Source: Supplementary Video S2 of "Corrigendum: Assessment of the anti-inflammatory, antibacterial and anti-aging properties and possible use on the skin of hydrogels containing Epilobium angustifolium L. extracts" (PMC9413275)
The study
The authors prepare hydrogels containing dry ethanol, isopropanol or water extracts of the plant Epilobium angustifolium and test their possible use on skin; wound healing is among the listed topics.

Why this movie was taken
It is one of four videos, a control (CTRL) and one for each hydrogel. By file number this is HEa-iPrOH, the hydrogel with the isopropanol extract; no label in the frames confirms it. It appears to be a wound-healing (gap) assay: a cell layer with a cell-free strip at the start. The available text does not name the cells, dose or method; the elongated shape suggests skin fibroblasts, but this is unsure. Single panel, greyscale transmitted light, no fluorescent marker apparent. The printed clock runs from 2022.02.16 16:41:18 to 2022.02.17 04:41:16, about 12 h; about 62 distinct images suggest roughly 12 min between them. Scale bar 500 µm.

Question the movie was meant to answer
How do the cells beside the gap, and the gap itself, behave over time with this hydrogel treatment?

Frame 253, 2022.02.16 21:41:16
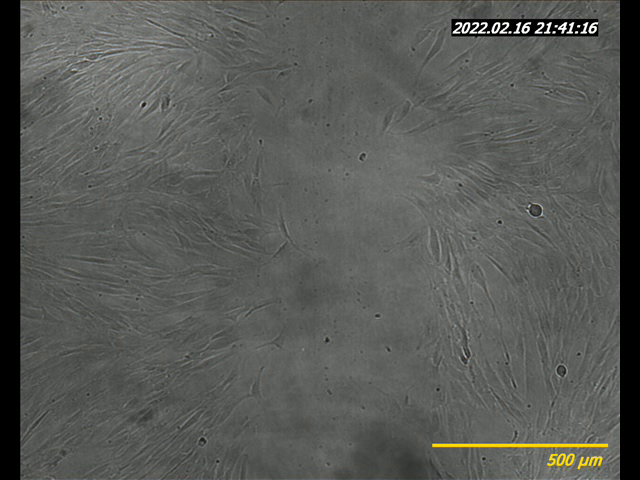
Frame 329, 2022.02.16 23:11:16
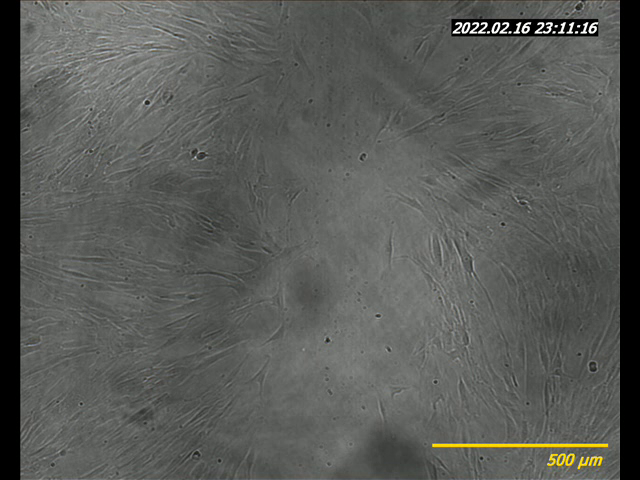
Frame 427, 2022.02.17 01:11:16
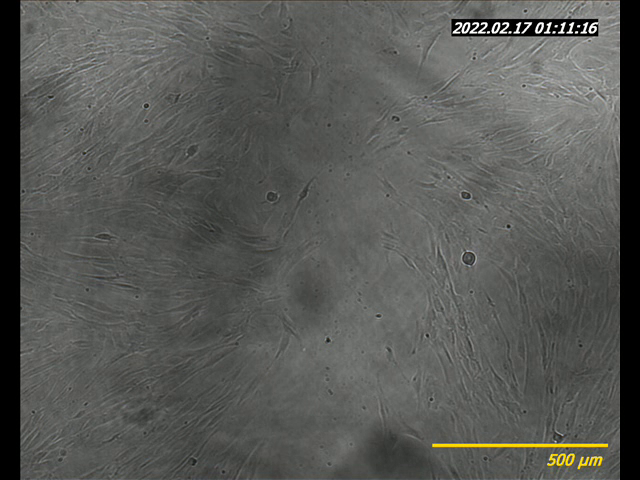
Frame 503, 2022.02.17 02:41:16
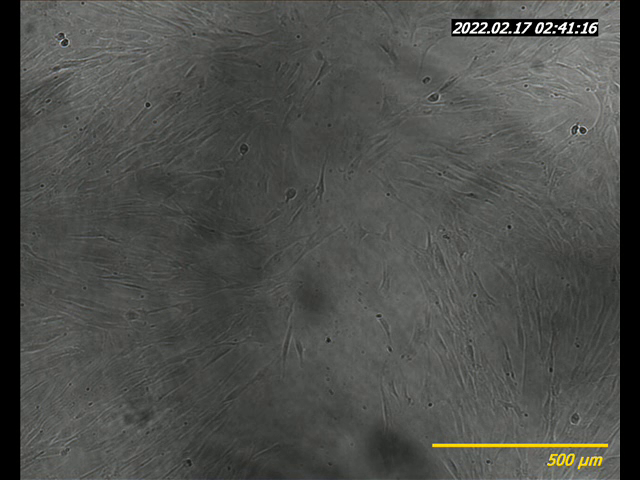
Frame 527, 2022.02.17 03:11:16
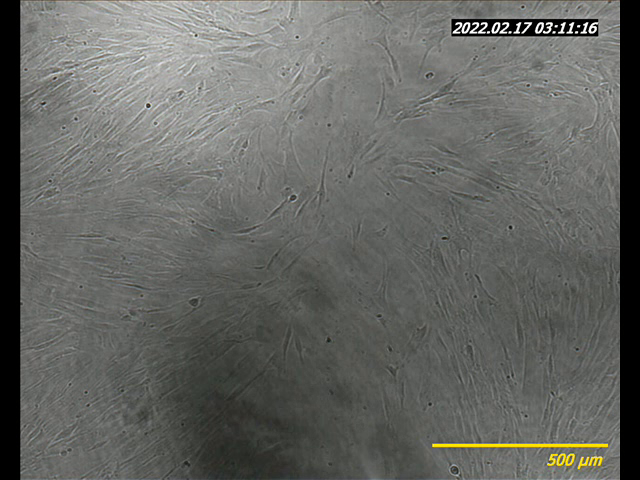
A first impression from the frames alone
A resting particle is picked up by the advancing stream and carried backward, opposite to the direction of advance. Seen: a small dark particle stays put in the bare strip for hours. It starts to move between 23:11 and 23:41 and by 01:11 has been displaced roughly 140 µm toward the upper-right layer, while another particle lower in the gap stays still, so field drift does not explain it. It may travel further until about 02:11, but compact cells nearby make its identity uncertain there. Established: migrating fibroblasts move surface-bound particles rearward through cortical and membrane flow coupled to actin. Inference: the particle works as an accidental traction or flow probe. It suggests active rearward transport over more than one cell body's worth of distance, perhaps with hand-over between cells in the file. It also dates the stream's arrival when thin fronts are too faint to see. Direct retraction of one cell that had stuck to the particle is an alternative.

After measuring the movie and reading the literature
Migrating skin cells carry debris backward, long distance
One resting speck of debris about 15 micrometres long in a wound gap began to move when the first skin fibroblasts arrived, and was then carried about 360 micrometres back toward the cell layer while the cell front advanced the other way; most other specks that cells reached did not make such a journey.

The cause of this event could not be tested: there is no label, one image per 30 min, and the cells under the particle are not resolved. What can be tested is the movement.

Ten resting particles in the gaps of three movies were checked. Cells reached eight. One of the eight was carried far back toward its layer. One went about 94 µm toward its layer and then partly returned; one in the control moved about 85 µm in an ambiguous direction; one was lost; four stayed. So this is one clear long journey, not a general rule.

The clear case is a compact body about 15 by 7 µm. For hours it moves no more than fixed debris does. At 23:11 a thin process comes close to it, judged by eye; a texture measure around it did not register this contact. One image later it has moved 41 µm toward the upper-right layer. It then travels almost straight, tumbling, for 357 µm net by the end. The stream's tip meanwhile advances roughly 180 µm the other way, and the field is still to 0.1 px. The first 145 µm is secure because no other candidate is nearby. The rest is probable: rival spots appear, and size and halo, not distance, decide.

The first reader was right about the movement, and understated how far it may go. Real sampling is 30 min, not 12.

Known biology probably explains it. Objects stuck to a fibroblast's edge are carried rearward with actin flow; the fastest step, 48 nm/s, is close to the 46 nm/s of beads on Swiss 3T3 cells. That match rests on one interval; the average is about half. Astrocytes in scratch cultures drag corpses with their processes, so pulling is a fair alternative. A second particle, at the opposite front, moved the opposite way, toward its own layer, in overlapping hours, which argues against a current in the medium. It later reversed, which fits a process pulling and extending better than steady flow.

Passing the particle from cell to cell would account for the distance and the late turn, but was not seen, and the turn lies where tracking is weakest. A hydrogel effect is unsupported: one control particle also moved.

The paper's passages report only gap closure; its Figure 5 image could not be opened. I judge this a long single case of a known kind. Coated beads, a membrane label and one-minute imaging would settle the mechanism.

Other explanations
1. A cell process or cell stuck to it and pulled it while retracting, about 20%. For: the second particle's in-and-out motion fits a process that pulls and then extends. Against: for the main particle no cell is seen travelling back and the front keeps advancing.
2. A small live, unspread cell moving by itself, about 10%. For: no viability marker. Against: hours of rest, no spreading, size kept.
3. Loosened, then drifted in the medium, about 5%. Against: two particles move in opposed directions in overlapping hours and small debris nearby stays.
4. Wrong linkage after 01:11, so that the journey is only ~145 µm, about 5-10% (ambiguous links). Field drift and splicing are excluded.
5. A hydrogel effect: untested and unsupported; one control particle also moved.

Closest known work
Nearest opened: PMC5299216 (passages). Poly-lysine beads on the lamellipodium of Swiss 3T3 fibroblasts move rearward at about 46 nm/s, equal to actin flow. Same: fibroblasts, rearward direction, similar peak speed. Left as new: one ~15 µm body, about 357 µm over 5.5 h, in a closing wound.
PMC3312890 (passages): after scratch injury astrocyte processes adhere to dead cells and drag them to the cell body. Differs: non-migrating astrocytes, engulfment, one cell.
PMC2518865 (passages): virus particles carried along filopodia and retraction fibres to the HeLa cell body by actin retrograde flow; far smaller cargo and distance.
Recalled, not opened: Abercrombie, Heaysman & Pegrum 1970; Harris & Dunn 1972.

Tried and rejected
Field drift and hidden motion between repeats: rejected. "All touched debris is carried back": rejected, 4 of 8 reached particles stayed. Ring texture as an automatic contact measure: did not flag contact at 23:11 for the main particle, so contact is judged by eye. Nearest-spot linkage: unique to 01:11, ambiguous later, resolved only by size and halo. Control particle near (335,271): not followable after contact, and a dark body there moves gapward. Faintest dots in a check (c, e, late f) not used; particle f was followed by eye instead. Searches for hand-over transport found no match.

